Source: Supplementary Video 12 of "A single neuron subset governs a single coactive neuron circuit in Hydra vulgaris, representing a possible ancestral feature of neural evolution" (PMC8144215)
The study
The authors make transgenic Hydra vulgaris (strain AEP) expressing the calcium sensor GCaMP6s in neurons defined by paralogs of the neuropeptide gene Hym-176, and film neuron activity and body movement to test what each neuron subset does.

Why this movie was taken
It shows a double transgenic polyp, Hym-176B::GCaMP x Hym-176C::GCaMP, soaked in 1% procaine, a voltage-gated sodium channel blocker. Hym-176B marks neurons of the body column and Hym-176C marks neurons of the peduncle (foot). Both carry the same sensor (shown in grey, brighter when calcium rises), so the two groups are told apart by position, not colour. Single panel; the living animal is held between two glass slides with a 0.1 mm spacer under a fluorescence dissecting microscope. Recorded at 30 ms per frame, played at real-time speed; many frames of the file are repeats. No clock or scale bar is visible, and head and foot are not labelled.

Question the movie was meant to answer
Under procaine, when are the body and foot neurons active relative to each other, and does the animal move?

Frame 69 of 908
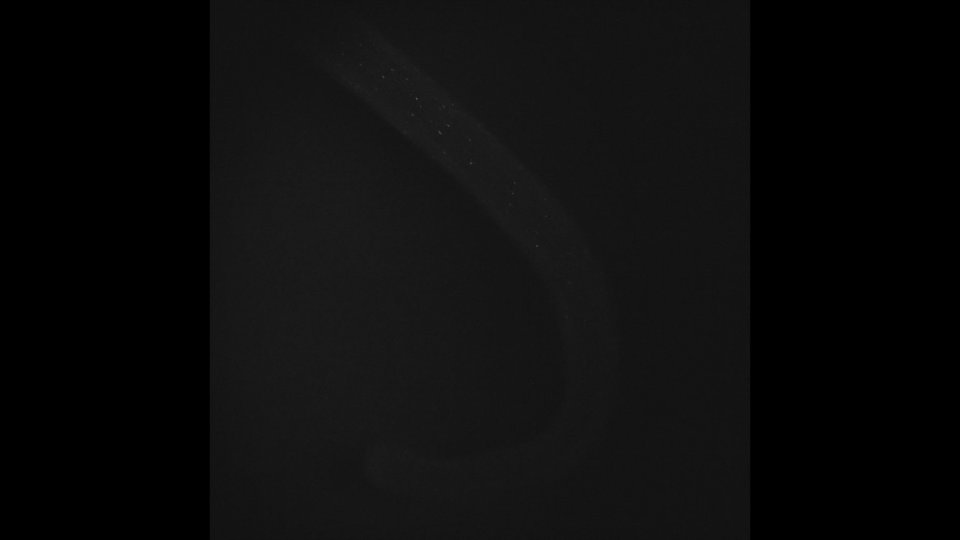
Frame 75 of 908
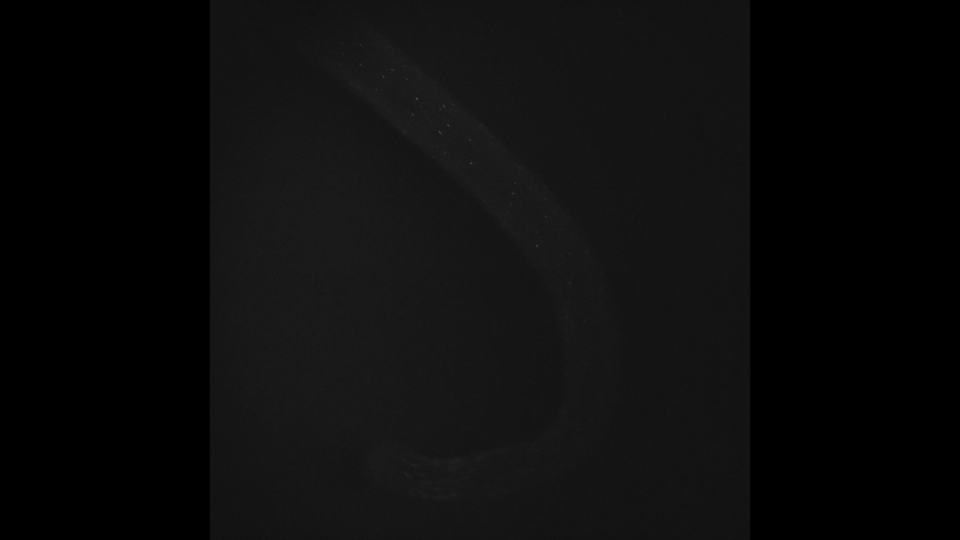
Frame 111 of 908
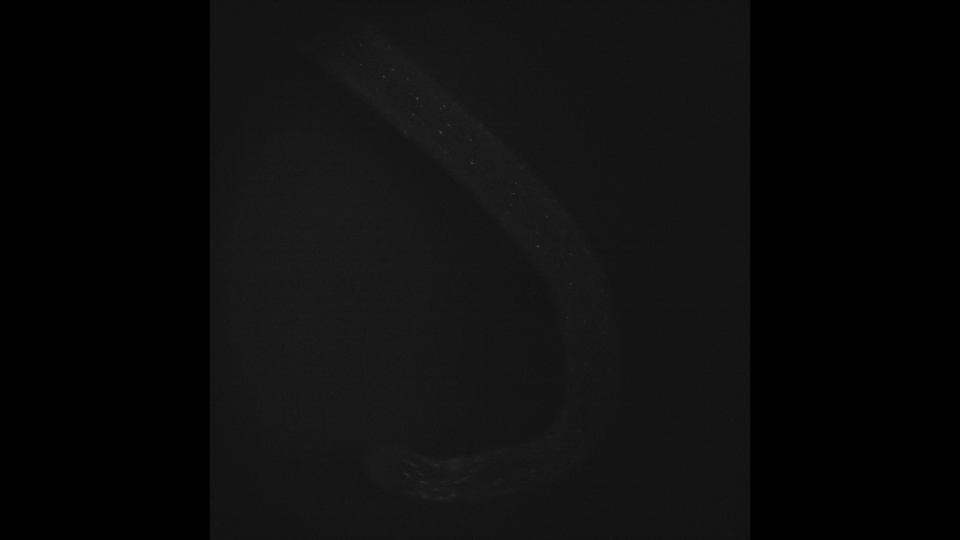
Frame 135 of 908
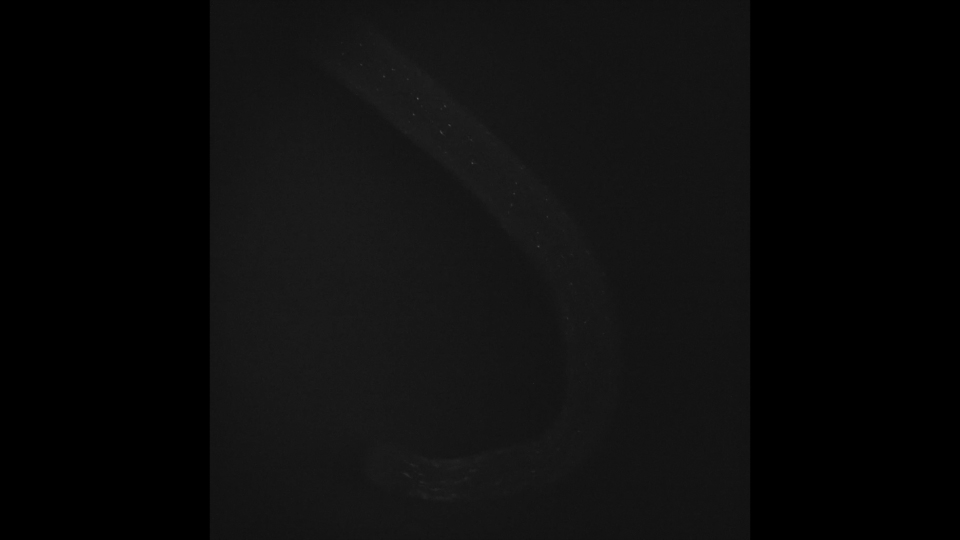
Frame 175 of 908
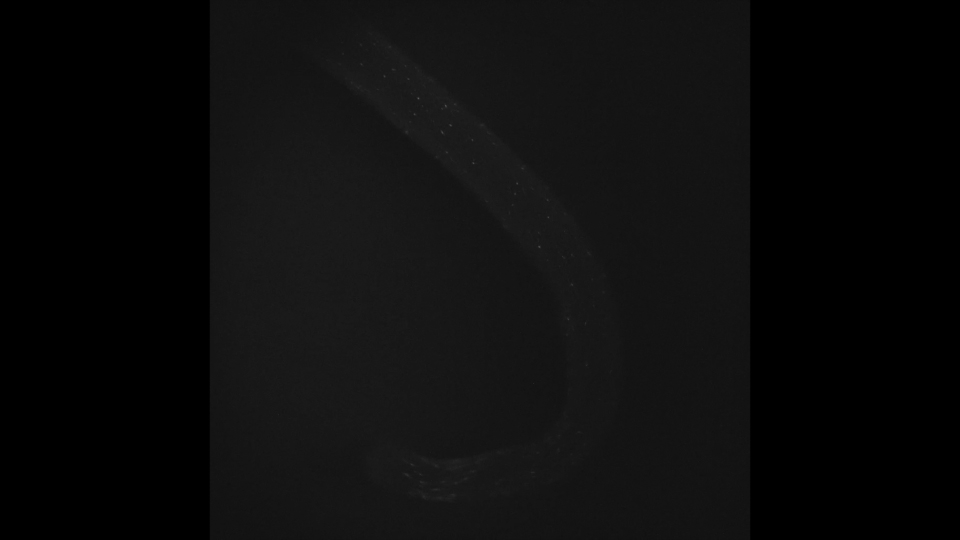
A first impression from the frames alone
Each volley starts in Hym-176B body neurons and reaches Hym-176C peduncle neurons about 0.4 s later, seven times out of seven. Seen in frames: the body arm brightens first, then cells round the bend, then the peduncle group, with nearly the same lag and no failures. Clearest at frames 69 to 78, where the body is up before the peduncle appears. Established: some work places a contraction pacemaker in the peduncle, other work gives the head network the larger role. Inference: in procaine the volley starts nearer the head, or both groups share an upstream drive with a fixed delay. Nearly half a second along one polyp is slow for a circuit usually described as synchronous, so procaine may be slowing a lag that is normally too short to notice, or the two sensors may rise at different rates.

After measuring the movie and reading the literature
Drugged Hydra: foot delay builds along the body
In one Hydra soaked in a sodium-channel blocker, nerve activity reached the foot about 0.45 s after the head-ward body in seven of seven volleys, as the authors already reported, but about nine tenths of that delay built up gradually along the body rather than as a jump between the two nerve groups.

What is missing comes first. No movie shows this animal before procaine, after washout, or with the column cut, and only one double-line animal was filmed under procaine. Conduction, and slowing by the drug, are therefore inferred.

The reader's observation is correct. In seven of seven volleys the foot follows the head-ward body by 0.38-0.56 s. It is also already published: the source paper plots these seven pairs from this movie, averages them at 0.435 s, and shows the traces again in Fig. S3C. As handed over, the finding is not new.

The paper treats body and foot as two synchronous groups and takes the lag as evidence of two circuits. I asked where along the animal the lag arises. Cells fall into two kinds by trace shape: foot-like cells repeat at constant height and fade, body-like cells climb and stay bright; the change comes at about 135 px from the foot tip. Within the body-like cells, firing time shifts by 0.088 s per 100 px. The extra step at the border is 0.036 s by half-rise, slightly above zero, and 0.023 s by onset, not distinguishable from zero. That is about a tenth of the lag. The lowest body-like cells fire close to the foot, and 0.30-0.53 s after the head-ward cells, in seven of seven volleys, though in four of them this rests on one cell.

The paper's tested body cells lie mostly near the head. My slope predicts for them a 0.443 s lag and 0.093 s spread, against 0.435 and 0.087 s published. This is consistency within one recording.

Several results go the other way. Volleys 5-7 do not fix the slope alone, and volley 6 gives a positive step. If cells below 210 px were all foot cells, the step would be 0.116 s. A scattered-light mixture fits volley 2 better than a delayed wave in most bands. The foot group fires together. In Movie 13 one of six pairs is reversed and one body volley has no clear foot response, so the foot can act separately.

Movie 14 sweeps down a body-only line in four of four volleys, as the paper's Fig. 5 reports.

My reading: in this animal the lag is mostly a gradient along the body (about 0.8), probably one slowed wave (about 0.65). Shared innexin 2 in both neuron types makes coupling plausible; graded upstream drive is not excluded. The recording weakens one argument for two circuits and does not prove one.

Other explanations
1. Two internally synchronous circuits with a fixed delay (the paper's reading). For: flat foot group; Movie 13 reversed and body-only volleys; foot-first spike in untreated animals (paper). Against, in Movie 12: two-block model AIC -1073 against -1409 for a slope; step about a tenth of the lag. As cause of most of the lag here: 0.07. That two separable circuits exist at all is not refuted.
2. Shared upstream drive with graded delays, no conduction between these neurons. Timing cannot exclude it. 0.2.
3. Different sensor rise rates. Both are GCaMP6s; a gradient inside one line cannot come from this, though local foot traces rise slower (12 against 8 frames) and may explain the small half-rise step. As main cause: 0.02.
4. Scattered foot light faking intermediate times. Local-background cells keep the slope. Delayed waveform beats mixture in volley 1 at 240-540 px and in volley 3 at 240-540 px, but the mixture is better in 6 of 7 bands of volley 2 against a delayed head waveform and in 5 of 7 against either. As main cause: 0.05.
5. Flicker, repeated frames, drift: act at all positions together. 0.01.

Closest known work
Nearest: PMC8144215 (source, opened). It already has the lag in this movie and a procaine-revealed head-to-foot wave in body neurons of another animal. Left as new: in the Movie 12 animal, the same kind of gradient accounts for about nine tenths of the lag called inter-circuit.
PMC10942621 (opened, passages): ec1 and ec5 assigned to one contraction-burst circuit, both express innexin 2; no border timing or procaine in the passages read.
PMC11452936 (opened, passages): ec5 belongs to that circuit, ec1A likely extends into the peduncle; synchrony, no lag.
PMC8324302 (opened, passages): hypostome integrates and informs the peduncle; cites calcium spreading foot to hypostome in contractions, the opposite direction.
PMC7452734 (opened, passages): circuit described as synchronous.
PMC3882753 (abstract opening only): innexin-2 antibody reduces spontaneous contraction.

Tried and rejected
My first version said there was little or no jump, using a border guessed at 110 px. With the border set by trace shape the half-rise step is small but above zero on raw cells, so I narrowed it. Border at 210 px: step 0.116 s, rejected because cells at 135-210 px behave like body cells. Regional hinge fits in volleys 4-7 were caught by flicker. Single-volley steps mostly too wide after volley 1. Mixture test mixed. Movie 10 fixed regions invalid under contraction; Movie 13 lower body too dim. Speed in mm/s not given: the figure's scale bar makes the animal implausibly thin.

